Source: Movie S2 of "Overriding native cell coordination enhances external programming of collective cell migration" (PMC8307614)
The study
The authors grow sheets of primary mouse skin keratinocytes, tune cell-cell adhesion through the calcium level of the medium, and apply a direct-current electric field as an external migration cue (electrotaxis).

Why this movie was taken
It applies the same field to sheets kept at three calcium levels. Three panels, labelled at the bottom: 1.0 mM (high, left), 0.3 mM (medium, middle) and 0.05 mM (low, right) calcium. Sheets were patterned with stencils on fibronectin-coated plastic and cultured 14 h in their medium. Grey is phase contrast; there is no fluorescent marker. The first hour is a no-field control, followed by 8 h at 2 V/cm; a red circle beside the clock means the field is on. The field is horizontal; the paper counts rightward motion as parallel to it. 10 min per frame, 0 to 540 min. Scale bar 500 µm; sheets are described as 2 × 2 mm, so the picture may be stretched vertically.

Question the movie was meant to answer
How do the sheets and their edges behave before and during the field, and does this differ with calcium level?

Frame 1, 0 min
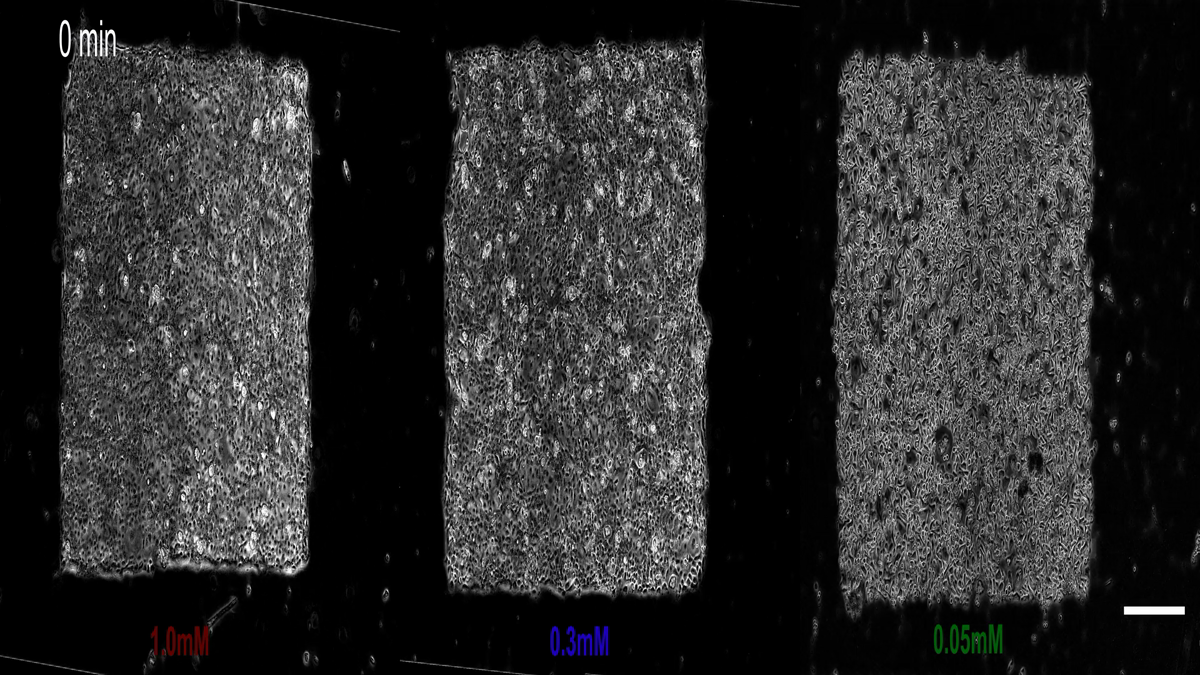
These sheets of mouse skin keratinocytes differ mainly in how firmly their cells hold one another. Calcium straightens and stiffens the outer domains of E-cadherin, letting neighbours bind and couple their actin through catenins; in keratinocytes, higher calcium also promotes desmosomes and, with time, differentiation. Each cell crawls by pushing out actin-rich lamellipodia and gripping fibronectin through integrins, so its path reflects both its own polarity and the pull of its neighbours. In other work, keratinocytes in a direct-current field polarise and migrate, usually toward the cathode. The experiment asks whether strong junctions help a sheet follow that cue or resist it.

No field is on yet, and all three sheets still keep the straight borders of their stencils, so none has spread far. At 0.05 mM, the keratinocytes are slender, individually outlined by phase halos and separated by small gaps, as expected where cadherin bonds are weak. At 1.0 and 0.3 mM, they form a more continuous, cobblestone-like layer with fainter boundaries, consistent with sealed contacts. Bright patches on these two sheets are probably rounded or piled-up cells, perhaps early stratification, though phase contrast cannot confirm this. Adhesion has thus already shaped the tissues; their motion cannot be judged from one frame.

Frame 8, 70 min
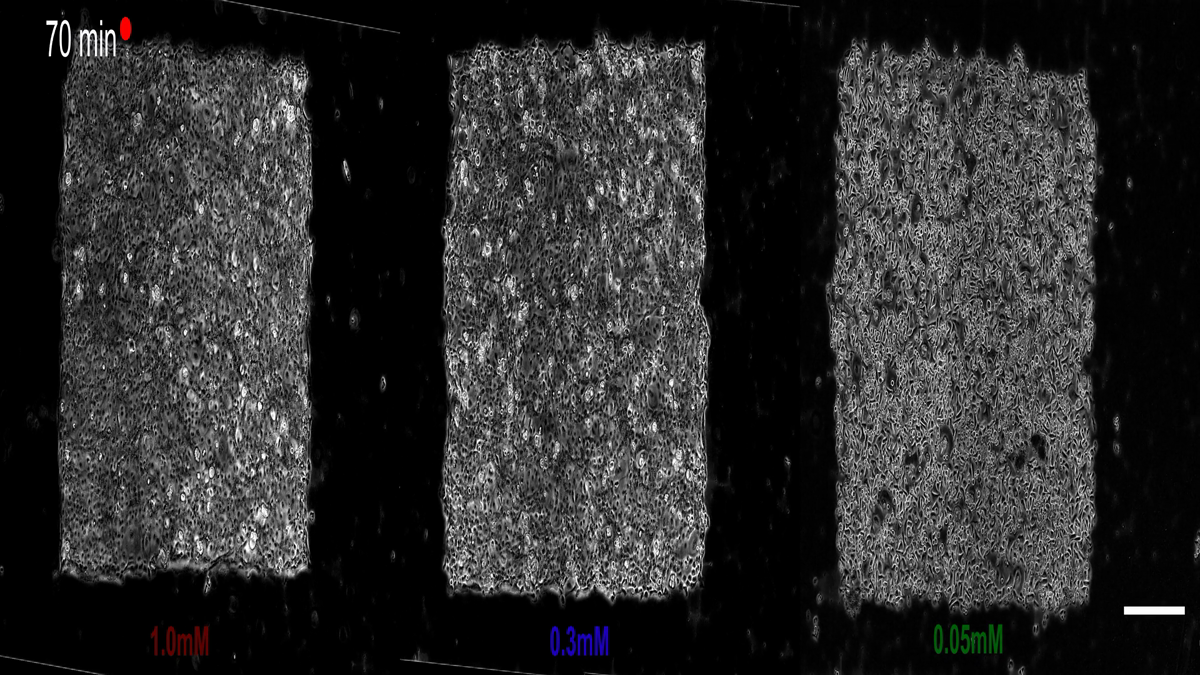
During the field-free hour the three sheets mostly hold their ground, each showing the motion its junctions allow. In the 0.05 mM sheet, keratinocytes keep shifting past one another: gaps close, others open elsewhere, and border cells crawl out around the stepped corner left by the stencil in small, uneven protrusions. Weak cadherin bonds probably let each cell follow its own lamellipodium. At 1.0 and 0.3 mM, bright cells largely keep their places relative to their neighbours, as expected where junctions resist rearrangement.

The 0.05 and 0.3 mM sheets widen by roughly 15 to 50 µm, on both the left and right sides; the 1.0 mM sheet does not measurably widen. No interior drifts to either side by more than about 10 µm in the hour. This looks like undirected spreading into free fibronectin, the baseline for judging the field.

The field came on at 60 min, and after ten minutes no sheet shows a clear rightward shift. Cells may already be polarising, as field-exposed keratinocytes do within minutes in other work, but this movie cannot show that at this scale.

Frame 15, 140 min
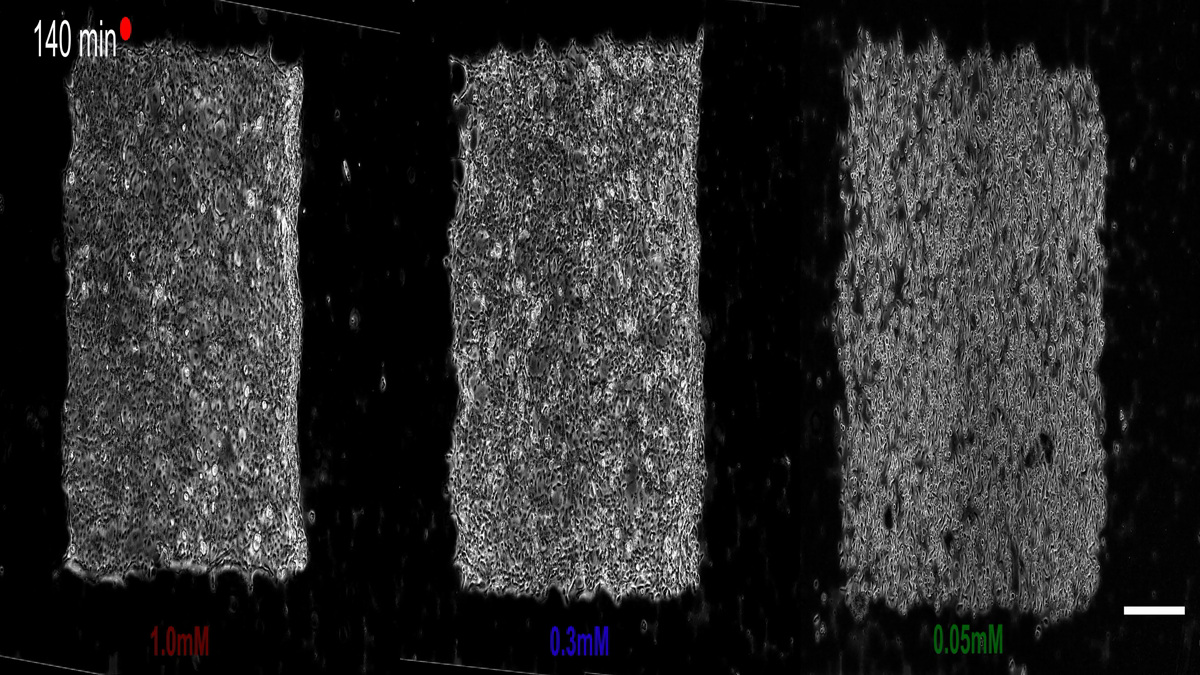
The field now drives cells rightward in all three sheets, but only the weakly joined sheet carries its front along. At 0.05 mM, keratinocytes start to move 10 to 20 min after field onset and soon reach 80 to 90 µm/h. The leading edge gains roughly 90 µm and the frayed trailing edge about half that. The cells and the gaps between them also line up across the field from about 80 to 100 min, an orientation common in electrotaxing cells (PMC12193095) and absent from the study's field-free 0.05 mM sheet.

At 0.3 mM, interior cells respond almost as fast, also reaching 80 to 90 µm/h, so this adhesion does not block guidance. Yet the leading edge draws back, by about 60 µm in its upper part and 20 µm lower down, so guided cells crowd into it. A few trailing cells stretch as tethers, suggesting adhesion resists their withdrawal.

At 1.0 mM, the interior peaks below 40 µm/h. The leading edge draws back by 70 to 90 µm, mostly in the first 30 to 40 minutes, and its rim becomes a bright, dense band. Lost lamellipodial grip, junctional tension or cell damage could each contribute. In the study's 0.3 mM sheet stained for damaged cells, the front had begun to withdraw before many of its cells stained, so death there probably follows the retraction; phase contrast shows neither here.

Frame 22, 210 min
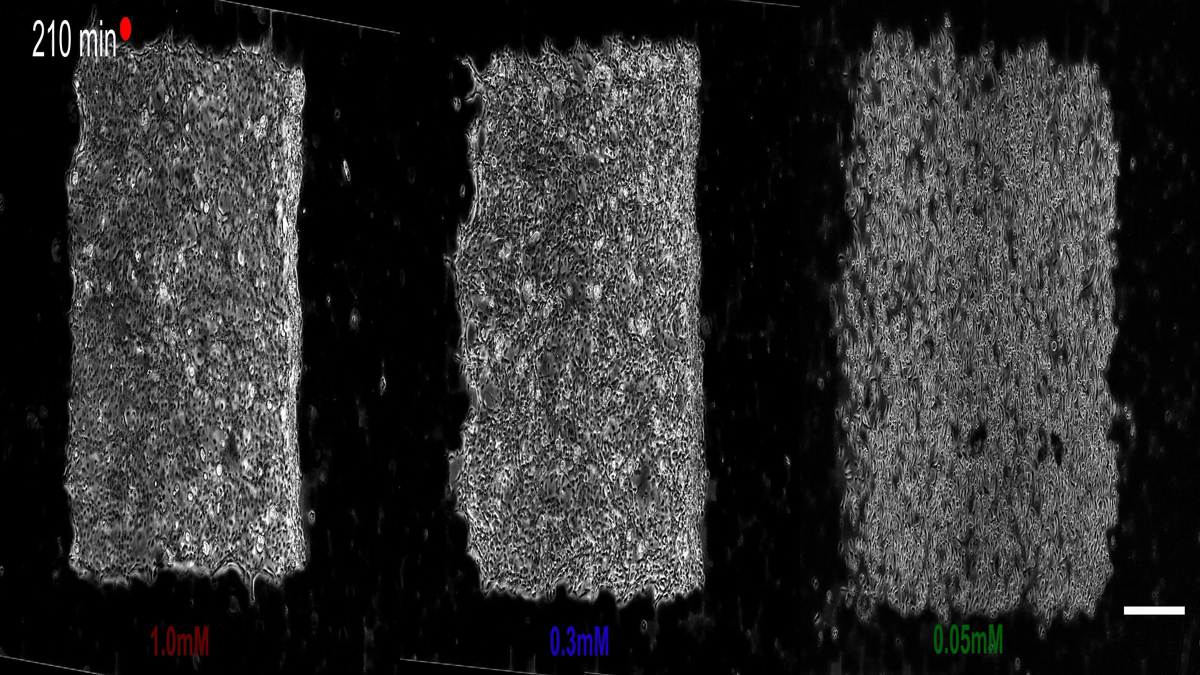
Junctions now seem to block the front of the sheet rather than the cells' response to the field. At 0.3 mM, interior keratinocytes keep moving at about 75 to 90 µm/h, as fast as the weakly joined cells, while their leading edge stays within about 10 µm of its place. The arriving cells slow and pack together in the last 100 to 200 µm behind that edge. The trailing edge moves inward by roughly 60 to 110 µm and becomes scalloped, with some cells holding on as neighbours withdraw, probably through lingering integrin grip.

At 1.0 mM, the leading edge has also stopped retracting. The interior drifts rightward by 30 to 40 µm and the trailing edge follows by about the same, so cells are still guided, though much more slowly, toward a stalled, bright rim.

At 0.05 mM, the leading edge advances steadily by another 90 to 100 µm, and an interior gap travels with it. The trailing edge moves less and frays as spaces open between cells, so the sheet goes on widening: weak junctions free the front but probably pull stragglers along poorly.

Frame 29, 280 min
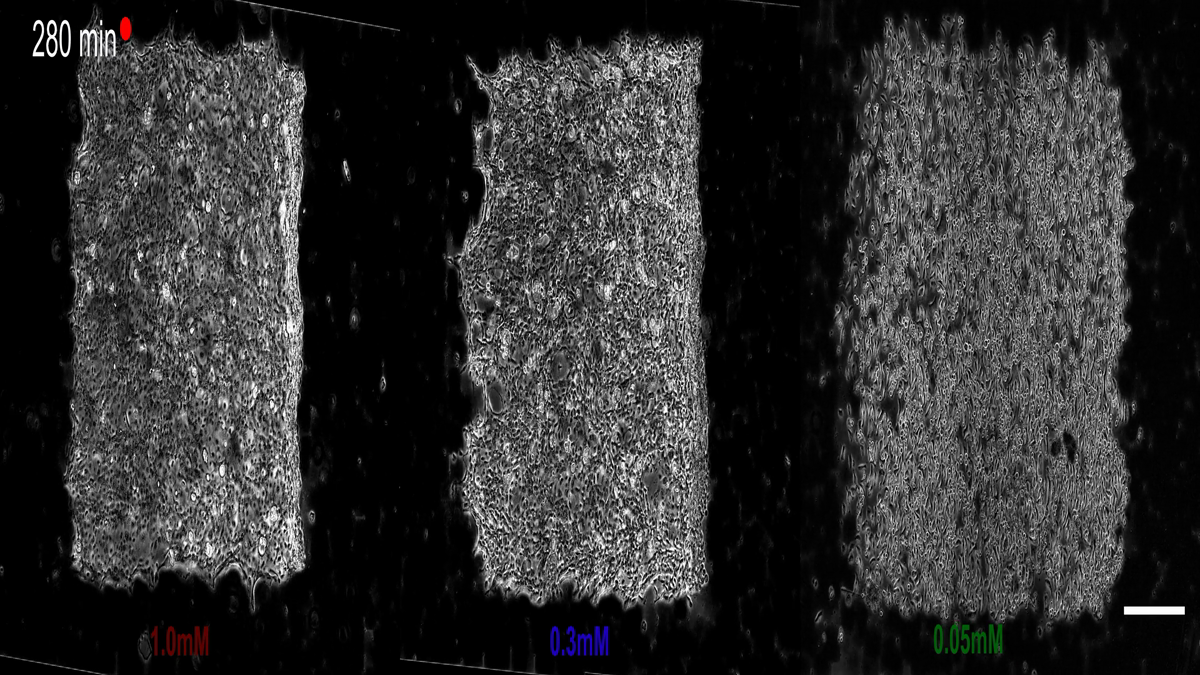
The field keeps driving all three sheets, but only the weakest junctions let a front keep pace with its cells. At 0.05 mM, the leading edge gains roughly 70 to 100 µm, while the frayed trailing border gains only 15 to 40 µm, so the sheet keeps widening. One interior gap closes as another farther forward travels with the cells, and new spaces open behind the trailing border. Neighbour exchange probably heals gaps in the crowded interior, while poorly coupled stragglers thin out the rear. Small streams also lengthen from the upper border, across the field, suggesting that free-space spreading persists alongside guidance.

At 0.3 mM, the interior still flows rightward by about 55 to 95 µm, but the leading edge only begins to creep out, by 15 to 30 µm, so cells go on accumulating behind it or are lost there. The trailing border deepens its scallops and tears open holes bridged by thin strands, as expected if cohesive cells pull away from neighbours still gripping the fibronectin.

At 1.0 mM, both edges barely move and the bright rim persists. The interior drift halves to about 15 µm/h but does not stop, perhaps because crowding and junctional tension increasingly oppose the guided push.

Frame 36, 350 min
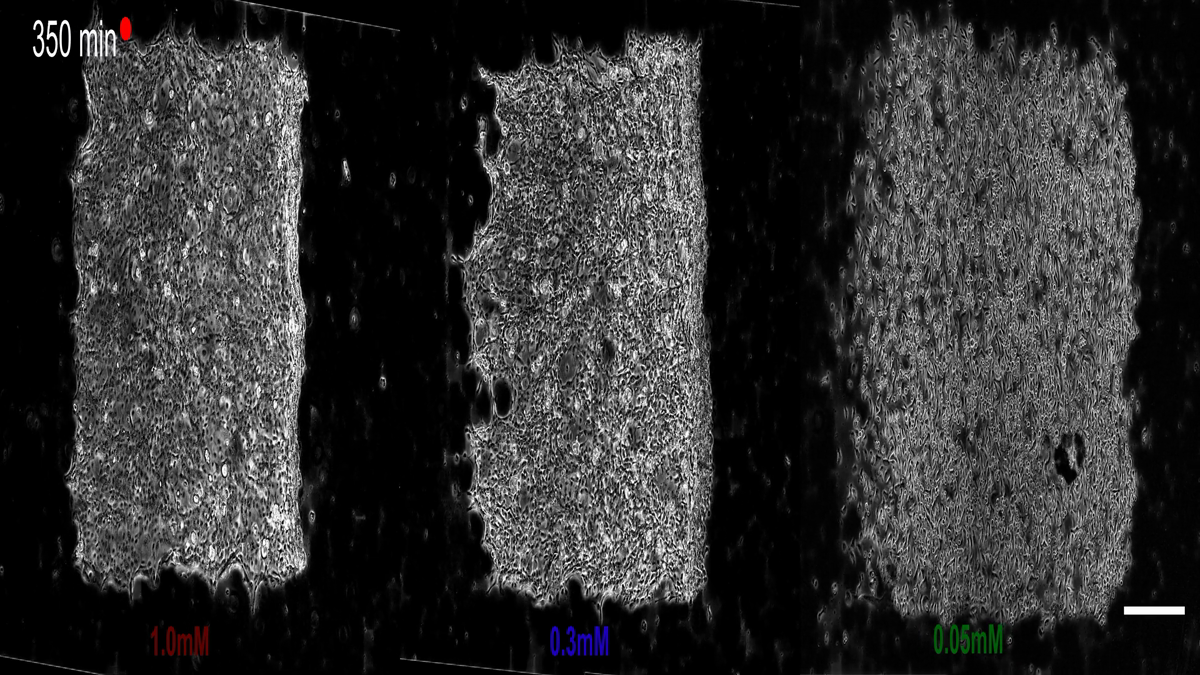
The low-adhesion sheet keeps following the field, though its cells have slowed to about 60 µm/h and its leading edge gains roughly 60 to 75 µm, less than before, while stragglers still fray the trailing border. One gap near the rear largely fills by about 320 to 330 min, probably by neighbour exchange. Near the front, a pair of small gaps travels on with the cells. Just behind them a separate, larger opening appears abruptly between 320 and 330 min, then holds its size, with bright material heaped between it and the pair. So sudden an opening looks more like a patch of cells peeling back or folding over than gradual crawling apart. Weak junctions may leave little to hold such a defect closed.

At 0.3 mM, the rear and its upper corner pull further inward, mostly by 30 to 70 µm, and trailing holes persist between anchored strands. The interior, still moving at 60 to 80 µm/h, continues to outrun the front, but the front now advances by 25 to 50 µm and passes its starting line over most of its length.

At 1.0 mM, the front stays stalled behind its bright rim. The trailing edge withdraws by about 25 to 30 µm along its whole length as the interior drifts at 10 to 15 µm/h, so strong junctions slow the guided movement without ending it.

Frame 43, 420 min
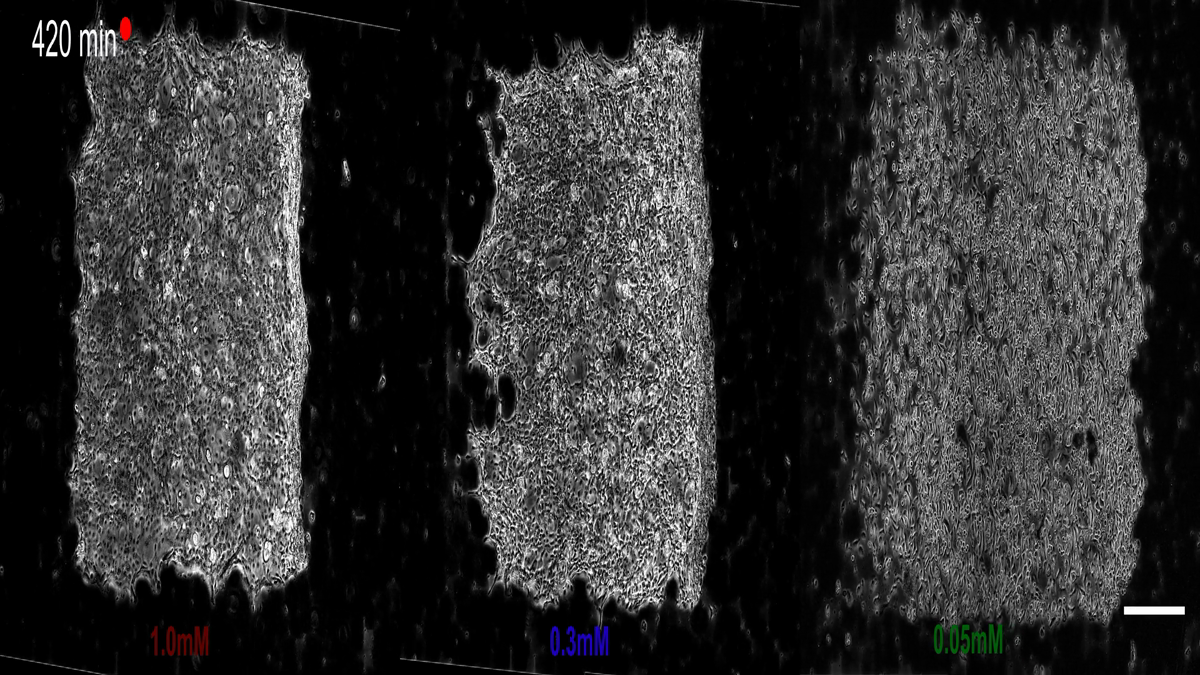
The low-adhesion sheet keeps following the field, but its front now breaks step. At 0.05 mM, the upper half of the leading edge gains roughly 65 to 70 µm while the lower part gains about 50 µm, so the border becomes wavy. Weak coupling probably lets neighbouring groups move at slightly different speeds. Inside, a gap near the upper front breaks up and mostly fills by about 400 min, consistent with neighbour exchange, while stragglers persist at the rear.

The large opening behind the paired front gaps narrows to a slit by 370 min and is gone by 380 min, while the pair itself drifts forward unchanged. Crawling alone seems too slow to close a space about 100 µm wide in ten minutes, so a folded flap of cells probably resettled, or an overlying object moved away.

At 0.3 mM, the trailing edge and its upper corner withdraw further between tethered cells, by up to 75 µm. The front creeps out by about 25 to 35 µm along its length, roughly half as far as the cells behind it travel. At 1.0 mM, the interior still drifts by 10 to 15 µm and the crowded rim persists, its middle regaining about 25 µm. Along the lower border, notches deepen between cells that stay anchored, suggesting sustained tension.

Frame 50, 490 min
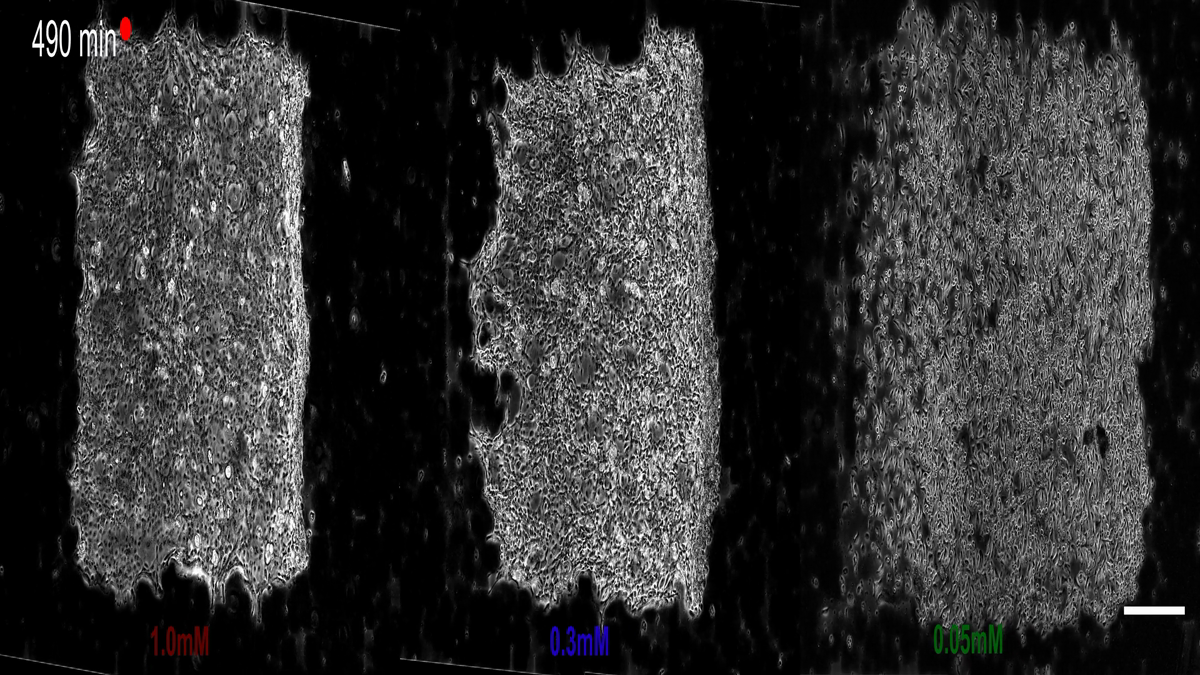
The low-adhesion sheet still follows the field after seven hours, and its front partly regains step. At 0.05 mM, the leading edge gains roughly 60 to 75 µm, most in its lower part, and smooths as lagging cells fill its shallow bays, while the deeper notch persists. Neighbouring groups therefore seem to keep different speeds only locally. Near the lower front, the two small openings travel forward side by side at about the speed of the cells, still divided by a thin strip, so this part of the tissue moves with little internal rearrangement. Behind, spaces loosen the tissue further into the sheet, since its front keeps outrunning its stragglers.

At 0.3 mM, the rear gives way in steps: strands near the upper corner slip free and draw into the sheet, and the border between other anchored cells is pulled inward. Interior cells slow to about 40 to 65 µm/h. The middle and lower front bulge out by a further 30 to 40 µm, so its block is leaky.

At 1.0 mM, the front barely moves and the interior drifts by only about 10 µm, consistent with junctions still restraining the tissue.

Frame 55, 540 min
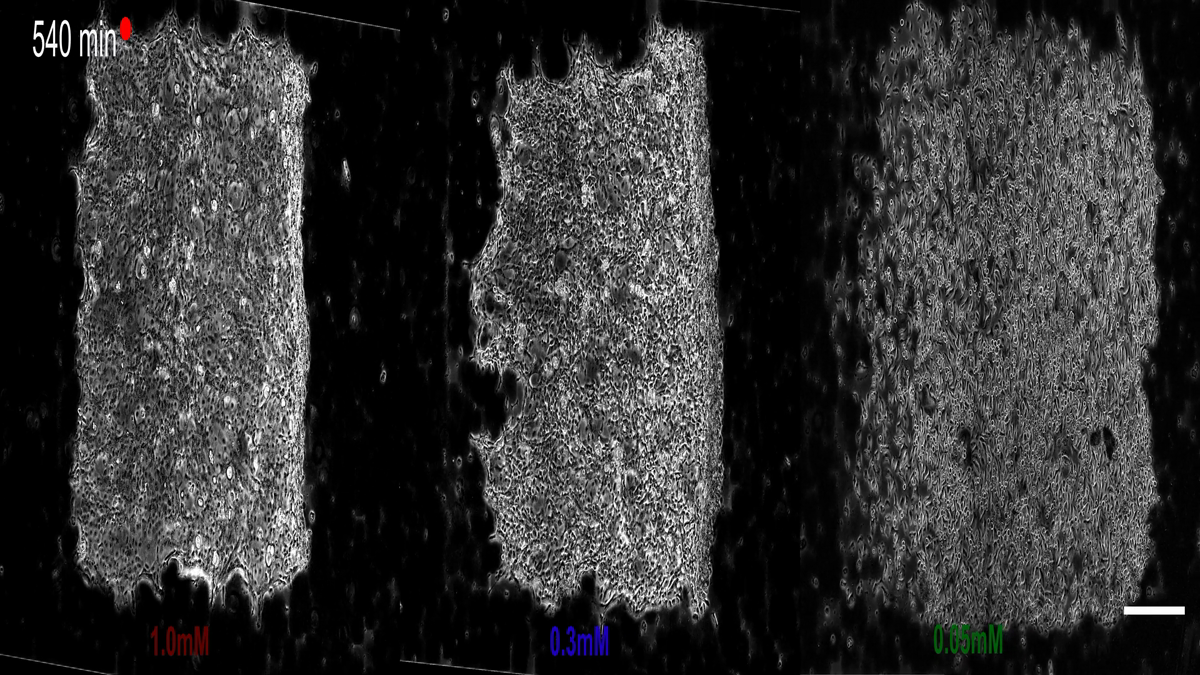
After eight hours the field still guides the low-adhesion keratinocytes, at about 50 to 55 µm/h from mid-sheet to front and about 40 µm/h in the rear fifth. At 0.05 mM, the leading edge advances by roughly 35 to 50 µm, and the paired gaps behind it by about as much or slightly more. One opening in mid-sheet shifts only about 20 µm and lengthens while cells curve past it; since its neighbours move on at full speed, cells probably fill its rear as others leave its front. A new space opens toward the rear from about 520 min, and the trailing cells remain sparse, so weak junctions probably let the rear stretch by transmitting little pull. The notch in the front grows shallower as its cells catch up.

At 0.3 mM, a strand bridging the largest trailing bay is drawn into the sheet. The lower and middle front advances by 30 to 50 µm, by now nearly as fast as the slowing cells behind it, while its upper part hardly moves.

At 1.0 mM, neither edge clearly advances, the bright rim persists and the interior drift is below 10 µm/h. Across the movie, strong adhesion did not abolish the response to the field, since interior and rear moved rightward by more than 100 µm, but it greatly slowed them and the front never advanced past its starting line.

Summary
In these keratinocyte sheets, calcium-dependent junctions decide first whether the front can advance, and only at the highest calcium how fast the cells inside can move. During the field-free hour (0–60 min), the 0.3 and 0.05 mM sheets spread by at most a few tens of micrometres on both sides, and the 1.0 mM sheet hardly at all.

After the field starts, the 0.05 mM keratinocytes migrate rightward, peaking near 90 µm/h and slowing to about 55 µm/h. By 540 min the leading edge has gained about 500 µm. The rear follows less and frays, so the sheet widens and loosens behind.

At 0.3 mM, the interior moves almost as fast and as far, by about 450 to 600 µm in mid-sheet. Its front first draws back by 20 to 60 µm, stands until about 240 min, then creeps past its starting line by 60 to 140 µm. Cells therefore pile up, or are lost, behind it. The rear withdraws by 200 to 400 µm, tearing between anchored cells.

At 1.0 mM, the leading edge draws back by 70 to 90 µm, mostly within 40 minutes, and becomes a bright, crowded rim. The interior peaks below 40 µm/h, travels a little over 100 µm and slows to under 10 µm/h.

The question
The movie answers most of this. Before the field, all edges are nearly static (0 and 70 min). With it, the 0.05 mM front advances steadily, the 0.3 mM front retracts, stands and then advances slowly while its interior and rear keep moving, and the 1.0 mM front retracts and never recovers its ground (140, 280, 420 and 540 min). Medium adhesion thus blocks the edge more than the cells' response; high adhesion limits both.

The study's other movies help with the cause. Field-free sheets at the same calcium levels spread on both sides for nine hours without directed drift, so the drift and retraction here need the field. With an E-cadherin-blocking antibody (DECMA-1), fronts at 1.0 and 0.3 mM do not retract but advance, and the 1.0 mM interior reaches about 100 µm/h. This supports E-cadherin adhesion as the brake. There is still one sheet per condition here and no field reversal, and calcium also affects differentiation and perhaps matrix grip.

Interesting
1. Cohesive fronts retract soon after the field starts, opposite to the cells behind them. Junctional tension, lost grip or cell damage could do this. E-cadherin block prevents it, but in the study's 0.3 mM sheet with blebbistatin the front draws back farther, which argues against myosin contraction as the main cause. Damage dye collects at a 0.3 mM front mostly after withdrawal has begun. I am confident of the retraction, unsure of its trigger. Traction microscopy with actin and damage imaging in the first 30 minutes could separate these.

2. The 0.05 mM keratinocytes and their gaps align across the field within 20 to 40 min of its onset, most strongly at about 110 to 210 min. This could reflect broad lamellipodia perpendicular to travel; such alignment is common in electrotaxing cells (PMC12193095). I am confident of the change, since it survives correction for the vertical stretching and is absent without a field. Field reversal or rotation would test what sets it.

3. At 0.3 mM, several hundred micrometres of tissue flow into a front that gains about 100 µm. Cells may compact, stack or die there, and the crowding may finally push the front out while the rear yields in steps as integrin anchors fail. The mismatch is firm, the fate of the cells is not. Nuclear labelling with a death marker and z-sections would test it.

